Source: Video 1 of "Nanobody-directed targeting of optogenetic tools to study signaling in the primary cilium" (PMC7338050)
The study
The authors fuse a nanobody to a ciliary targeting sequence (mNphp3(201)) so that it can carry fluorescently tagged optogenetic tools and cAMP biosensors into primary cilia of mammalian cells and zebrafish, and use these to study cAMP signalling.

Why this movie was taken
It is a test of a biosensor in the cilium. Live mouse mIMCD-3 cells express the cAMP sensor mlCNBD-FRET (FRET pair cerulean and citrine) and the cilia-targeted anti-eGFP nanobody mNphp3(201)-VHHenhancer-mCherry; mCherry is not shown. Top row: a cilium given 250 µM IBMX (phosphodiesterase inhibitor); bottom row: a cilium given buffer only. Columns: cerulean (cyan), citrine (yellow) and the cerulean/citrine ratio, the FRET readout of cAMP (dark blue low, through red and yellow, to white high). Spinning-disk confocal, 445 nm excitation, z-stacks with 1 µm steps every 10 s at 37 °C; the printed clock runs from 00:00 to 09:50 (min:s). Stimulus was added after a baseline; the exact time of addition is not stated in the text. Scale bar 2 µm.

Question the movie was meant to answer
Does the cerulean/citrine ratio in the cilium change over time with IBMX or with buffer, and if so when and how?

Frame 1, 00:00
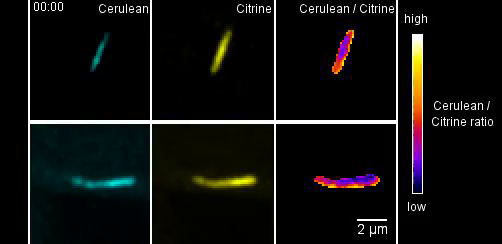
The primary cilium of a kidney collecting-duct cell is a single, immotile, microtubule-based projection whose membrane carries its own signalling proteins. Other work shows that its cAMP depends on synthesis by adenylyl cyclases, breakdown by phosphodiesterases and exchange with the cell body through the ciliary base. Here the mNphp3(201)-nanobody fusion binds the sensor's GFP-like fluorophores and carries the sensor into the cilium. When cAMP binds mlCNBD, energy transfer from cerulean to citrine falls, so the ratio rises (PMC4811770). IBMX blocks phosphodiesterases, so it should reveal any ongoing cAMP synthesis that breakdown normally offsets; buffer controls for addition, drift and bleaching.

Both cilia are well loaded: cerulean and citrine fill shafts about 3.1 µm (IBMX cell) and 4.3 µm (buffer cell) in projected length, with only faint sensor signal around the buffer cilium. The low ratio along both cores fits low resting cAMP, probably before any stimulus, with basal synthesis and degradation in balance. The higher values along the rims, mostly on one flank of the buffer cilium, are probably not cAMP gradients: a small molecule should even out across so thin a shaft almost instantly, whereas dim edge pixels and slight channel offset distort ratios. The ratio is uncalibrated, so each cilium is best compared with its own baseline.

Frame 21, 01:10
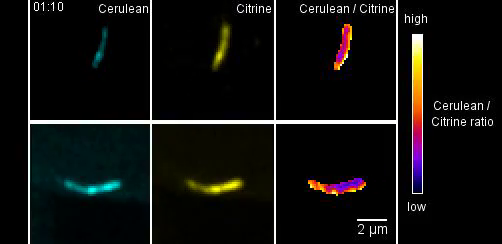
Both cilia drift toward a higher ratio in this first minute, before any treatment is marked, so this is probably not a drug response. Averaged over the whole cilium, the buffer cilium climbs from 0.35 to about 0.42 of the printed scale within 30 s and stays there. The IBMX cilium rises from 0.43 to 0.55 at 00:50–01:00, when cerulean turns dim and patchy, and falls back to 0.50 at 01:10. The shared direction suggests settling of focus, early bleaching or slow cellular adjustment rather than lost phosphodiesterase activity. It sets a caution: a real cAMP response must exceed this drift and the flicker of a small, dim sensor pool.

The buffer cilium keeps a low-ratio core over most of its length. Its dimmer end reads higher, probably because cerulean-rich background from the cell weighs more where ciliary sensor is sparse; a standing cAMP gradient is less likely, since cAMP should spread along a few micrometres within seconds.

Both shafts swing and bend, and the buffer cilium bows and shortens in projection. These immotile cilia are probably being moved passively, by fluid or by forces at their base.

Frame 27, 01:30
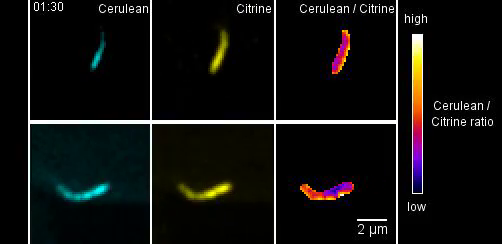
The IBMX cilium settles back near its starting cAMP readout. The high ratio at its lower end at 01:10 drops by 01:20, and by 01:30 most of the core is back in the low range while cerulean brightens there; the whole-cilium average falls to 0.45 of the scale. Rising cAMP should do the opposite, so either IBMX is not yet present or breakdown was restraining too little synthesis for its block to show yet.

The buffer cilium holds the slightly higher level it reached in the first half minute, about 0.42 against 0.35 at the start, so that early drift was lasting even though its local patches flicker. The high-ratio stretch of its dimmer half extends to the bend at 01:30, while the brighter half stays low. Because the bend is fairly bright, sparse sensor alone does not explain its high ratio; movement between exposures may add to it, as the shaft shifts sideways and bends more sharply. A real local cAMP rise remains possible but unlikely, since diffusion should quickly erase such a step.

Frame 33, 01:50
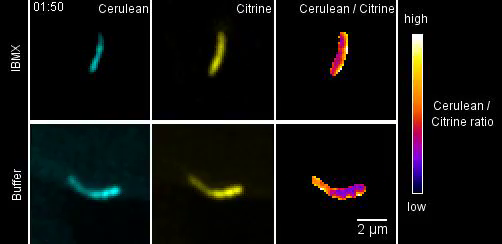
The stimuli probably reach the cells about now: the row names "IBMX" and "Buffer" first appear at 01:50. If they mark addition, everything before was resting baseline. That baseline was noisy, with the IBMX cilium ranging from 0.41 to 0.55 of the scale on average and the buffer cilium from 0.35 to 0.43, and it says nothing about how strongly phosphodiesterases restrain ciliary cAMP.

The IBMX cilium shows no clear cAMP response yet. Its core stays low at 01:40, then edges up at 01:50, but the highest values line one flank, as expected from a small shift or channel offset. The change is no larger than the 01:00 flicker. IBMX must still cross the membrane, and cAMP must then accumulate through basal synthesis, so some lag would be expected.

The buffer cilium's bend falls back to a low ratio by 01:40 and stays there, while its dimmer arm dips and then rises again as the shaft moves. A boundary that shifts like this argues against a stable cAMP compartment and fits motion and sparse sensor.

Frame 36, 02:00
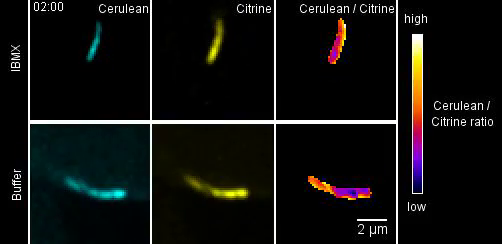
Ten seconds after the row names appear, the IBMX cilium still shows no shaft-wide rise in cAMP. Its lower, brighter half drops to a slightly lower ratio, while its dimmer upper half moves up. Accumulating cAMP should raise both halves together, because it spreads along a shaft this short within seconds. The opposing changes therefore fit noise and motion better, with the dim half most affected. If IBMX has just arrived, ten seconds may be too short for it to enter and for basal synthesis to build up cAMP.

The buffer cilium keeps its low-ratio bright half, marginally lower near the middle, and its high-ratio dim arm, so handling alone has not changed its cAMP.

The whole IBMX cilium shifts by just under 1 µm, and the buffer cilium straightens and lengthens in projection. Fluid disturbed by the addition could be pushing them, but both cilia also moved before this, so motion does not date the stimulus.

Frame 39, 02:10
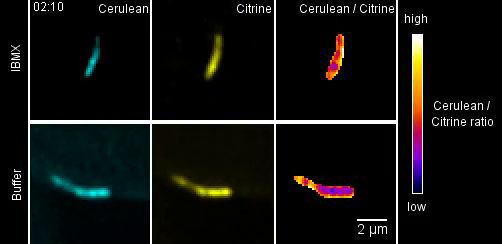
The IBMX cilium may be starting to accumulate cAMP, but this frame alone cannot show it. Its brighter lower half, which dipped at 02:00, now reads higher, leaving only a small low-ratio core, while the dim upper end falls slightly. The two halves have thus swapped direction within 10 s. Accumulating cAMP would lift both and keep them up, so noise in a small sensor pool remains the simpler reading. If IBMX arrived near 01:50, any phosphodiesterase block has yet to produce a clear excess of synthesis over breakdown.

The buffer cilium keeps low cAMP along its bright half, with the lowest values still in the middle of the shaft. Its dim arm stays high but breaks into patches, as expected where sensor is sparse.

Both cilia are displaced by about 1 µm with little change in shape, so each was probably carried along with its cell or the stage rather than bending itself.

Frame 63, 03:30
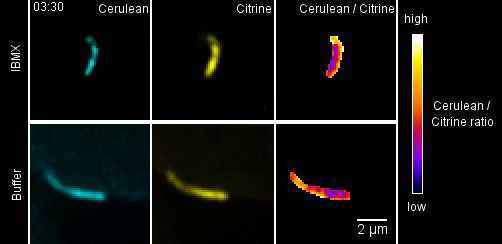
The IBMX cilium moves to a slightly higher average ratio from 02:20, but its share of this rise is not yet distinct from the control's. At 02:20 all four quarters of the shaft read raised together, the first such frame. The core falls low again by 02:50, climbs at 03:10 and is low along most of the shaft at 03:30. Even so, the whole-cilium average from 02:20 to 03:30 is about 0.55 of the scale against 0.48 before the labels. Well-mixed cAMP accumulating behind phosphodiesterase block could do this. The buffer cilium also rises, however, from 0.40 to about 0.47, so drift or bleaching could explain most of it.

The IBMX cilium's upper end curls into a hook at 02:50, 03:00 and 03:30, and reads high each time. That end is dim and moving, so sparse sensor and imperfect channel overlap explain this better than a cAMP pool confined to one end.

The buffer cilium's kink relaxes into a smooth arc, while its lowest-ratio stretch shrinks toward the brighter end. This change without IBMX could reflect tilt, sensor brightness or acceptor bleaching; an IBMX response must exceed it.

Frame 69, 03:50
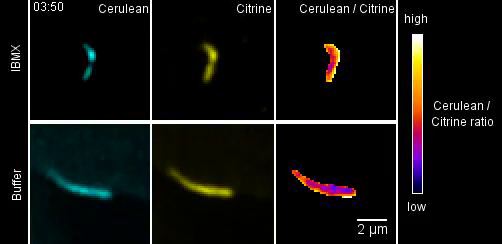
The IBMX cilium may be gaining cAMP at 03:50, but a single frame cannot establish that. Its core is still low along the lower half at 03:40. Ten seconds later both the hooked upper part and the lower end read higher, leaving a small low patch mid-shaft, and the whole-cilium average climbs from 0.51 to 0.58. A rise in both halves is what accumulating cAMP should produce if phosphodiesterase block leaves basal synthesis unopposed. However, similar peaks at 02:20 and 03:10 were partly lost again. The remaining low patch lies where cerulean breaks into two segments while citrine stays continuous, so it probably reflects noise or movement between exposures rather than a low-cAMP pocket.

The buffer cilium goes the other way: its low-ratio core spreads back through the bend toward the dim arm, as the shaft keeps its smooth arc, and its average falls from 0.48 at 03:30 to 0.43, close to its level before the labels. Part of its earlier rise was therefore reversible. The two cilia diverge here for the first time, and the IBMX cilium must hold its higher ratio in later frames to count as responding.

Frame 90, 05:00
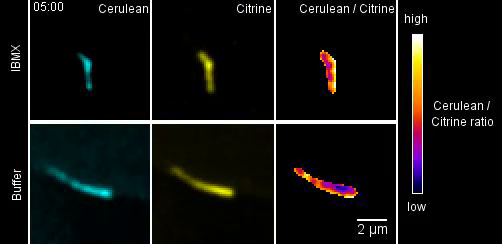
The IBMX cilium now reads higher along its whole shaft for about 40 s, and the buffer cilium does not follow. From 04:00 to 04:30 its average stays at 0.60–0.62 of the scale, above every exposure before the labels, with nearly all of the core raised. This is the first sustained, shaft-wide rise and is what cAMP accumulating behind phosphodiesterase block should produce, about two minutes after the row names appeared.

The rise then partly reverses. From 04:40 low values return mid-shaft and below, and the average falls to 0.51 at 04:50 before recovering to 0.56 at 05:00, still above the 0.48 of the baseline. Phosphodiesterase block should keep cAMP up while IBMX is present, so part of the peak may be optical: citrine is dimmer from 04:00 to 04:30 and brightens as the ratio falls and the lower shaft swings upright. The high flank at 05:00 is probably a channel offset.

The buffer cilium shows no matching rise: its dim arm jumps at 04:00 and then fluctuates, while its bright end stays low and its average remains 0.43–0.48.

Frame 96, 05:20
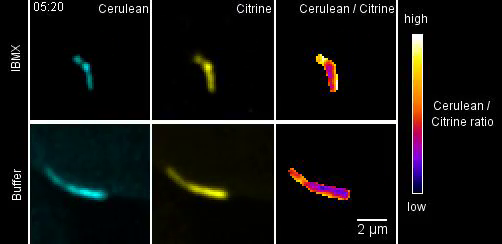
The IBMX cilium keeps an intermediate ratio, about three and a half minutes after its label appeared: its average of 0.54–0.58 lies above its baseline of 0.48 but below the 04:00–04:30 peak. Its main shaft keeps a low-ratio core at 05:10 and 05:20, so the full height of that peak has not returned. The bent-over upper end carries much of the excess, climbing step by step over 20 s. At 05:20 cerulean forms a distinct spot there while citrine stays dim. Lost energy transfer could produce that pattern, and sparse sensor alone explains it less well than before. However, cAMP confined to this end should spread down the shaft within seconds, and the shaft does not follow. Movement between channel exposures as the end folds over is therefore more likely. The high flank persists, as expected from a channel offset.

The buffer cilium stays near baseline, at 0.41–0.43: the low ratio extends along its brighter half toward the bend, while the high patch in its dim arm fades and shifts. Its cAMP synthesis and breakdown appear balanced; any imbalance in the IBMX cilium is modest.

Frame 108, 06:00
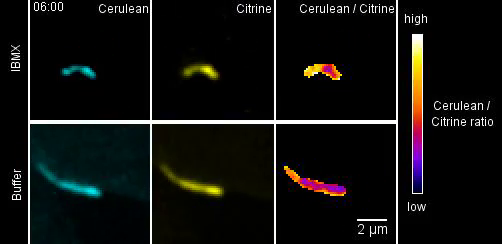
The IBMX cilium's average ratio climbs again, to 0.62 of the scale by 06:00, about four minutes after its label appeared. All four exposures here lie above its highest baseline value, so its cAMP may be rising modestly beneath large local flicker. Its bent-over end reads lower at 05:30, peaks at 05:40 with a bright cerulean spot, falls at 05:50 and rises again at 06:00. Such reversals every 10 s fit movement and noise in a small sensor pool better than local cAMP accumulation. By 06:00 the raised ratio reaches over the arch and the lower end also reads higher, leaving a low patch in the brighter limb. This could reflect phosphodiesterase block, but the cilium has just flattened and its lower limb is foreshortened, so altered channel overlap could also contribute. Only a rise that persists in both limbs would separate the two.

The buffer cilium's dim arm rises to a peak at 05:40 and partly falls back, while its brighter half fluctuates in the lower range. Its average stays at 0.44–0.49, so its cAMP appears close to balance.

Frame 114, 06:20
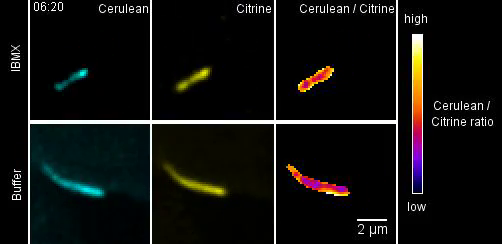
The IBMX cilium may be settling at a modestly higher cAMP level. As the arch straightens by 06:10, most of the shaft reads raised, its average reaches 0.63 of the scale and the low patch in its brighter limb shrinks to a moderate one. By 06:20 both halves share a similar mid-range core and the average is 0.57, so the strong difference between limbs has gone while the ratio remains above baseline. A more even, raised ratio is what well-mixed cAMP would produce if phosphodiesterase block left basal synthesis unopposed. The formerly high limb falls between 06:10 and 06:20 although its cerulean is still dim, so sparse sensor alone does not explain its earlier high values; bending and imperfect channel overlap probably contributed.

The buffer cilium also rises at 06:10, to 0.51, its highest average so far, and not only in the dim arm: its bright half becomes patchy and reads higher. By 06:20 the arm falls back and low values reach the bend again, but the bright end stays raised. A whole-cilium excursion of this size without IBMX shows that a raised frame in the treated cilium is weak evidence by itself.

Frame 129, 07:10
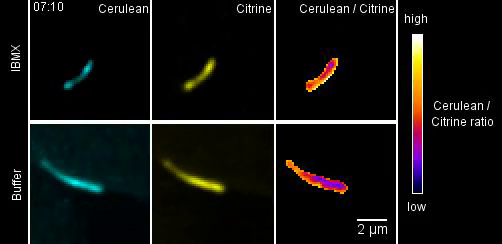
The IBMX cilium holds a raised average ratio over these 50 s, although not an even one: 0.61–0.64 of the scale from 06:30 to 06:50, then 0.58 and 0.56, against 0.48 before the labels. Phosphodiesterase block letting basal synthesis lift cAMP remains the simplest biological reading, with strong local noise on top. From 06:30 to 06:50 its lower half and middle read high, peaking at the lower end at 06:50, while its upper end stays moderate to low. By 07:00 the peak fades, and at 07:10 low values run along the upper core. The peak coincides with a compact cerulean spot at the lower end, so lost energy transfer there is possible. However, cAMP should equalise along so short a shaft within seconds, so noise and shifting channel overlap as the cilium curves upward better explain the difference between ends.

The buffer cilium keeps a low ratio along its bright half, lowest at 06:40, while its dim arm dips at 06:30 and climbs back. Its average returns to 0.42–0.46 after the 06:10 excursion, so the two cilia are clearly further apart than at the start.

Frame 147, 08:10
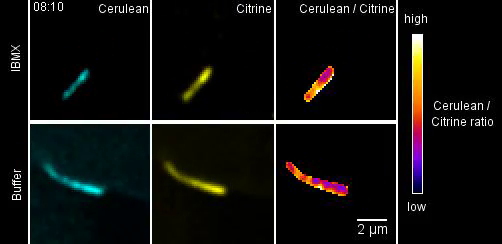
The IBMX cilium's average ratio stays raised more than six minutes after its label appeared, at 0.57–0.64 of the scale, although the rise is not uniform along the shaft. The upper end reads high at 07:30 and somewhat raised at 07:50, but each time falls back within 10 s, and at 08:10 a broad low-ratio core fills that half as the shaft straightens. The lower half stays mostly mid-range to high throughout. A lasting average fits a modest response to phosphodiesterase block. The uneven part does not: freely diffusing cAMP should raise both halves, and at 08:10 the low-ratio half is also the brighter one in both channels. Both channels are also dimmer from 07:20 to 08:00, which tends to push the ratio up. Uneven sensor signal and the persistent high flank, probably channel offset, therefore explain the difference between halves better than a cAMP compartment.

The buffer cilium dips to 0.40 at 07:20 and then reads 0.47–0.50 through 08:10. Its dim arm climbs to a peak at 08:00, then drops sharply by 08:10, most clearly at its tip, while its bright half stays low but patchy. Swings this large without IBMX show how weakly local ratio changes report cAMP here.

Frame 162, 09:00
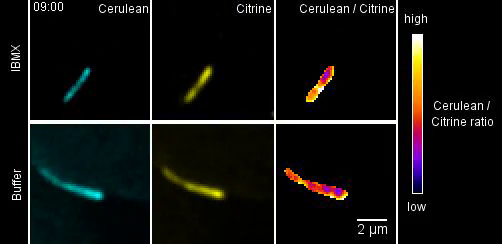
The IBMX cilium's average ratio remains raised about seven minutes after its label appeared, between 0.57 and 0.64 of the scale, still without an even plateau along the shaft. The average peaks at 08:20 and dips at 08:30. Its lower end reads low at 08:30 and 08:40, and the lower half then climbs at 08:50 and stays high at 09:00. The upper half also reads raised at 08:50, as accumulating cAMP would require, but its low core is back 10 s later. The average is therefore better evidence for a modest effect of phosphodiesterase block than any single stretch of the shaft.

The highest values form a narrow mid-shaft band, where the sensor signal thins between two brighter segments. cAMP should diffuse away from such a band within seconds, so dim signal is the likelier cause. The shaft stays fairly straight throughout, so noise in a small sensor pool probably contributes more here than bending.

The buffer cilium's bright half reads low from 08:20 to 08:50, then rises by 09:00, leaving only small low patches. Without IBMX, one raised frame is probably fluctuation or a change of focus, since citrine also dims in it.

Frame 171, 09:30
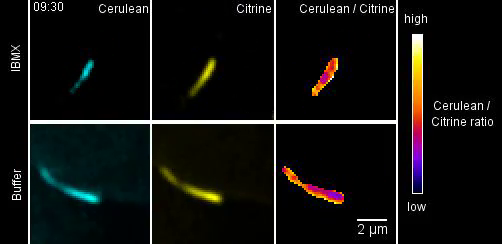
The IBMX cilium's ratio slips over these 30 s, its average falling step by step from 0.61 at 09:00 to 0.54 at 09:30, though its low-ratio core is still smaller and less deep than at the start of the movie. At 09:10 the upper half rises and the lower end falls, so most of the shaft briefly shares a mid-range ratio. By 09:20 low values are back in the upper half, and at 09:30 they sit mid-shaft while the upper end reads raised. A low patch that moves every 10 s cannot be a fixed cAMP compartment and fits noise in a sparse sensor pool, with cerulean thinning along the lower half. A modest rise from phosphodiesterase block remains possible, but the decline shows that it has not become a firm plateau.

The buffer cilium does not return to its earlier level. Its bright half regains some low patches by 09:10, but the average stays at 0.49–0.51, so the rise at 09:00 was more than a single-frame fluctuation. Its dim arm stays mostly high, with only the outermost tip dipping. The control is thus drifting upward without IBMX, perhaps through acceptor bleaching, focus or slow cellular change.

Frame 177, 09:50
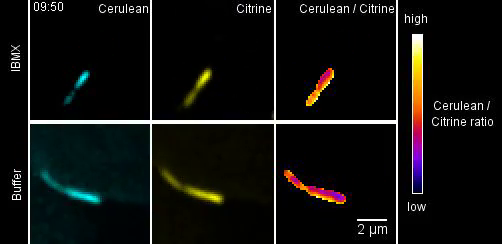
The IBMX cilium ends the movie with no uniform cAMP plateau, but its ratio stays higher over much of the shaft than at the start, averaging 0.58–0.60 of the scale against 0.48 before the labels. At 09:40 its middle and lower half read high and only a small low patch remains near the upper end; by 09:50 that patch has widened along the brighter upper half. The lower half stays high at both times, where cerulean is dim and broken while citrine is continuous, so weak signal probably inflates it.

The buffer cilium keeps a lower ratio than the IBMX cilium, and its dim arm now falls, with a low patch at its base at 09:40 and mid-arm at 09:50. Its average of 0.47–0.49 is nevertheless above its own baseline of 0.40, so the control also ends raised.

The two cilia therefore differ now by only slightly more than before the labels, after a wider gap in the middle of the movie. The IBMX record fits phosphodiesterase block slowly unmasking basal cAMP synthesis, but much of its final rise is matched by drift in the control. With one cilium per condition this cannot be settled.

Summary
A primary cilium's cAMP reflects adenylyl cyclase synthesis, phosphodiesterase breakdown and exchange with the cell body. The mNphp3(201)-nanobody brings mlCNBD-FRET into the shaft, where cAMP binding lowers energy transfer and raises the cerulean/citrine ratio. IBMX should raise cAMP only as fast as basal synthesis supplies it. In other mIMCD-3 experiments IBMX promoted cyst growth without light-driven synthesis, read as phosphodiesterases holding basal ciliary cAMP down (PMC9346484).

Both cilia start with low-ratio cores and drift upward before the condition labels appear at 01:50, which may mark addition. Averaged over the whole cilium, as a fraction of the printed scale, the IBMX cilium reads 0.48 before the labels and about 0.55 from 02:20. It reaches 0.61 at 04:00–04:30, dips to 0.51 at 04:50, averages about 0.60 from 06:00 to 09:00 and 0.58 in the last minute. The buffer cilium goes from 0.40 to about 0.46 by 02:20, stays near that level, and drifts to 0.49 in the last minute. Both cilia swing and bend throughout.

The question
The movie answers partly. The IBMX cilium's ratio rises gradually and, despite strong flicker, every exposure after 02:00 averages above its mean before the labels. The buffer cilium also rises, but less and mostly by 02:20. The part specific to IBMX is the extra gap between the cilia: about 0.07 before the labels, 0.08 until 03:50, 0.13–0.14 from 04:00 to 08:50, then 0.09 in the last minute. This fits phosphodiesterase block slowly unmasking basal synthesis, becoming distinct about two minutes after the labels, without a sharp onset or firm plateau. It is weak evidence: the extra gap is similar to the drift in the control, part of the change goes with dimmer citrine, and there is one cilium per condition. Acceptor bleaching would also raise the ratio. Many cilia, and a cAMP-insensitive sensor given IBMX, are needed.

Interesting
1. The buffer cilium's dim arm usually reads higher than its bright half (02:00, 07:10). After subtracting local background the two ends are nearly equal (before the labels, cerulean/citrine 1.10 against 1.01 becomes 0.95 against 0.92), so cell background over sparse sensor explains most of it. A standing cAMP difference is unlikely. Test: background-corrected ratios with a cAMP-insensitive mutant sensor and a base marker. Confidence in an artefact: fairly high.

2. The IBMX cilium hooks, folds and straightens (about 02:50–06:20). Fluid or cell movement could push it; primary cilia bend in smooth, hinged or kinked shapes under flow (PMC3555858), and actin-driven motion of the basal body also moves them (PMC7105448). Flow bending has been reported to lower ciliary cAMP in renal epithelia (PMC6484033), so movement might affect cAMP as well as optics. Test: image without addition or flow, with a basal-body marker, with and without actin or myosin inhibitors.

3. The IBMX cilium's sensor separates into brighter segments with a thin mid-shaft (07:10, 09:50). This could be uneven sensor loading, a membrane constriction or only dim signal and defocus. Confidence in a real structure: low. Test: a ciliary membrane marker with faster imaging, and FRAP of the sensor.

